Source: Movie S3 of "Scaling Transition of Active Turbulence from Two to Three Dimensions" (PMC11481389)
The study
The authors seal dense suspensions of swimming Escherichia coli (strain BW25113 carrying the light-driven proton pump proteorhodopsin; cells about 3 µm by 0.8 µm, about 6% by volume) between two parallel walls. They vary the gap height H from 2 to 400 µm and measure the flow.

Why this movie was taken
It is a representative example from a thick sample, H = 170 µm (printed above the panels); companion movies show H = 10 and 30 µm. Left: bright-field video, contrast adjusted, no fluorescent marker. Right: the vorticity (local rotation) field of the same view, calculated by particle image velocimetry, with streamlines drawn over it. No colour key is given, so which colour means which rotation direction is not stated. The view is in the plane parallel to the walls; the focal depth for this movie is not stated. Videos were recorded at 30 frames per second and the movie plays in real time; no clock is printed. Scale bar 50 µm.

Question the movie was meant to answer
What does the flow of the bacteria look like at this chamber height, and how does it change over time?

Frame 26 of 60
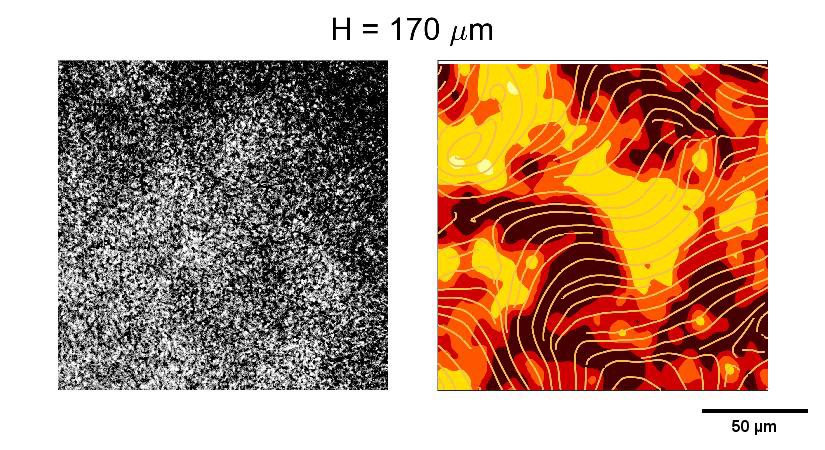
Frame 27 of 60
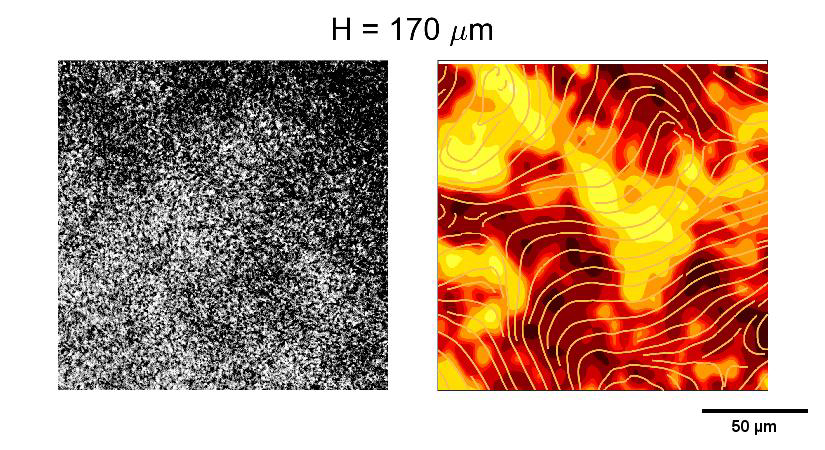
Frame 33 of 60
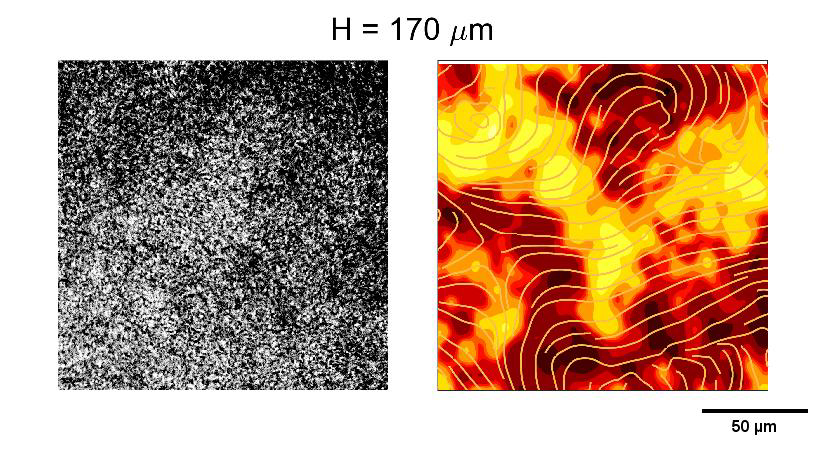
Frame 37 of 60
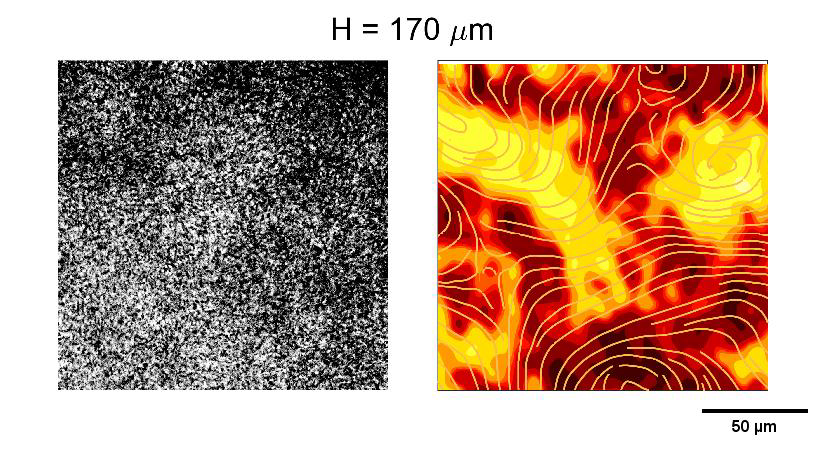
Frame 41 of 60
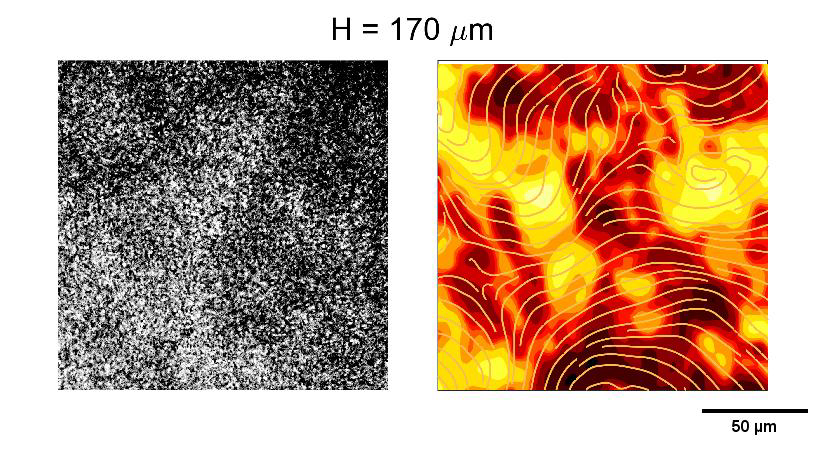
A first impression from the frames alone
The stream bends like a transverse wave: rotation bands lie across the flow, as a bend instability of aligned pushers would predict. Seen: from about frame 29 to 39 one sense of rotation forms a continuous oblique band, over 100 µm long and roughly 25-35 µm wide, flanked by the other sense. Streamlines cross the band at a steep angle and reverse their bend there. The flanking regions are very roughly 80 µm apart. In a simple shear layer the streamlines would run along the band, so this rotation comes largely from curvature, with sideways motion alternating along the stream. Known: theory predicts that aligned pusher suspensions are unstable to bending. Inference: the cells may be aligned along the stream and buckling it, with vortices such as the compact one at frame 37 condensing from the bends. The notes describe a meander but do not link it to this instability. Fewer than two wavelengths fit in the view, and the net stream itself makes streamlines cross the bands.

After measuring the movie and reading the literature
Bent rotation band: real, but probably ordinary turbulence
In one movie of a thick layer of swimming bacteria, a rotating band over 100 µm long really does lie across a bending stream, but random flow of similar size makes such bands about as often, and whether aligned cells are buckling could not be tested.

Dense swimming bacteria push fluid ahead and behind, and theory says a suspension of aligned pushers should buckle. The first reader saw an oblique rotation band crossed by a stream and asked whether this was that buckling. The decisive test, whether cells lie along the stream and their alignment bends first, cannot be run properly here: cells are unlabelled and blurred by depth.

The band is real: one event, 11 of 11 frames. Velocities recomputed from the bright-field panel reproduce the drawn rotation (r = 0.88). The band is 113-152 µm long, the flow crosses it at 61-69 degrees, and bending of streamlines supplies 57-67% of its rotation.

It is not clearly special. Over the whole field, bending supplies 49%, against 49% and 52% in the two thinner samples and 50% in random isotropic flow. Synthetic bend waves give 61-83% and shear waves 0-28%. Random flows without bacteria show a long, cross-flow, bend-dominated patch in 60-68% of snapshots; the movie does in 71% of 59 frames. Both thinner samples have shorter ones, with sizes limited by my resolution.

Several measurements lean the other way. Sideways motion alternates over a shorter distance along the stream than across it (31 against 48 µm, P about 0.06). Rotation varies more along than across the stream (0.55-0.59, random 0.49 +/- 0.06), and the whole-field bending share climbs to 0.60 at frame 39, level with the noisy bend-wave control. The bend strengthens at 3 of 4 heights, falls at the fourth, and drifts faster than simple carriage at 4 of 4. Each departure is modest, all come from one event chosen after seeing it, and they are not independent.

Image texture shows no significant alignment with the stream, though the same measure finds alignment with the stretching direction here and weak flow alignment in both thinner samples; this does not exclude aligned cells. The compact vortex at frame 37 strengthens where rotation was nearly all shear at frames 29-31, though earlier rotation near the band's lower end leaves its origin open.

The paper already attributes vortex size to bend-type unstable modes of aligned pushers, and its vortex diameter of about 100 µm at this height is similar to the spacing here. It does not describe this band. So the mechanism is the authors' proposal, the band is most likely an ordinary large bend of the turbulence, and this movie neither demonstrates nor rules out buckling. Absolute speeds are uncertain, since mine exceed the plotted means.

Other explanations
(1) A visible bend instability of cells aligned along the stream, about 20%. For: the five deviations listed above, and the authors' theory uses bend modes. Against or unclear: image texture shows no significant alignment with the flow here (frames 26-39: 0.0052, null 0.0002 +/- 0.0030; all frames 0.0040 +/- 0.0025), while alignment with the stretching axis is detected (0.0188, null 0.0006 +/- 0.0037). Weak flow alignment is detected in 2 of 2 thin movies (raw 0.0057, null 0.0000 +/- 0.0016; and 0.0036, null 0.0005 +/- 0.0010), so the null here may only reflect blur. The bend is already strong at 3 of 4 heights when first tracked (2.5-3.3 per s at frame 21), but more than doubles at the fourth, y = 45 µm (1.70 to 3.75 per s by frame 37). The authors' coefficient of 0.04 s implies growth within a few frames, which this movie cannot separate from a saturated state.

(2) The compact right-hand vortex (frame 37) condenses from the bend: not shown, about 10% (can coexist with either cause). Its strong-rotation region has curvature share -0.04 at frame 29 and 0.07 at frame 31, then strengthens from 2.85 to 6.78 per s by frame 41 while the share stays at or below 0.39. In the other direction, at frame 25 the rotation in the same box lay at (112,72) µm with share 0.56, close to the lower end of the band, so descent from it is not excluded. n = 1 vortex.

(3) Display or PIV artefact, under 3%.

(4) Plain shear layer, under 3%: streamlines cross the band and curvature dominates its ridge.

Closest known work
Nearest, opened: PMC11481389 (source). Same movie, and it already ties vortex size to bend-type instability of aligned pushers through averaged statistics and linear theory. Left as new: only the description of one band and its curvature/shear split, which is a generic property of such flow.
PMC5440851 (opened, selected passages): simulated active nematics in channels pass through distorted streamlines and a vortex lattice to turbulence. Same theme; differs as a channel simulation near onset.
PMC13086583 (opened, selected passages): says the pusher description successfully predicted the bend instability and turbulent flow in active nematics. A statement of the known idea.
PMC11929451 (abstract opening only): vortex reversal before confined bacterial turbulence; different geometry.
Saintillan and Shelley 2008 and Chandrakar et al. 2020: seen only as references in the supplement, not opened.

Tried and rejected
A check tracked the wrong (dark) sign of rotation for the oblique band and right-hand vortex; redone in checks. Subtracting the time-mean orientation at each point could hide steady alignment, so a check used raw and constant-debiased versions with shifted nulls. The patch rule differed between checks, so surrogates were rerun with the a check rule in a check. Duplicate or frozen frames: none seen (frame-to-frame correlation 0.20-0.24). A static zero-shift correlation spike was removed before the velocity fit. Not run: cell-orientation growth, separate fields of view, out-of-plane flow. Ten literature searches returned no paper measuring curvature against shear rotation along streams in bacterial turbulence, but they cover only titles and abstracts of an openly licensed subset.

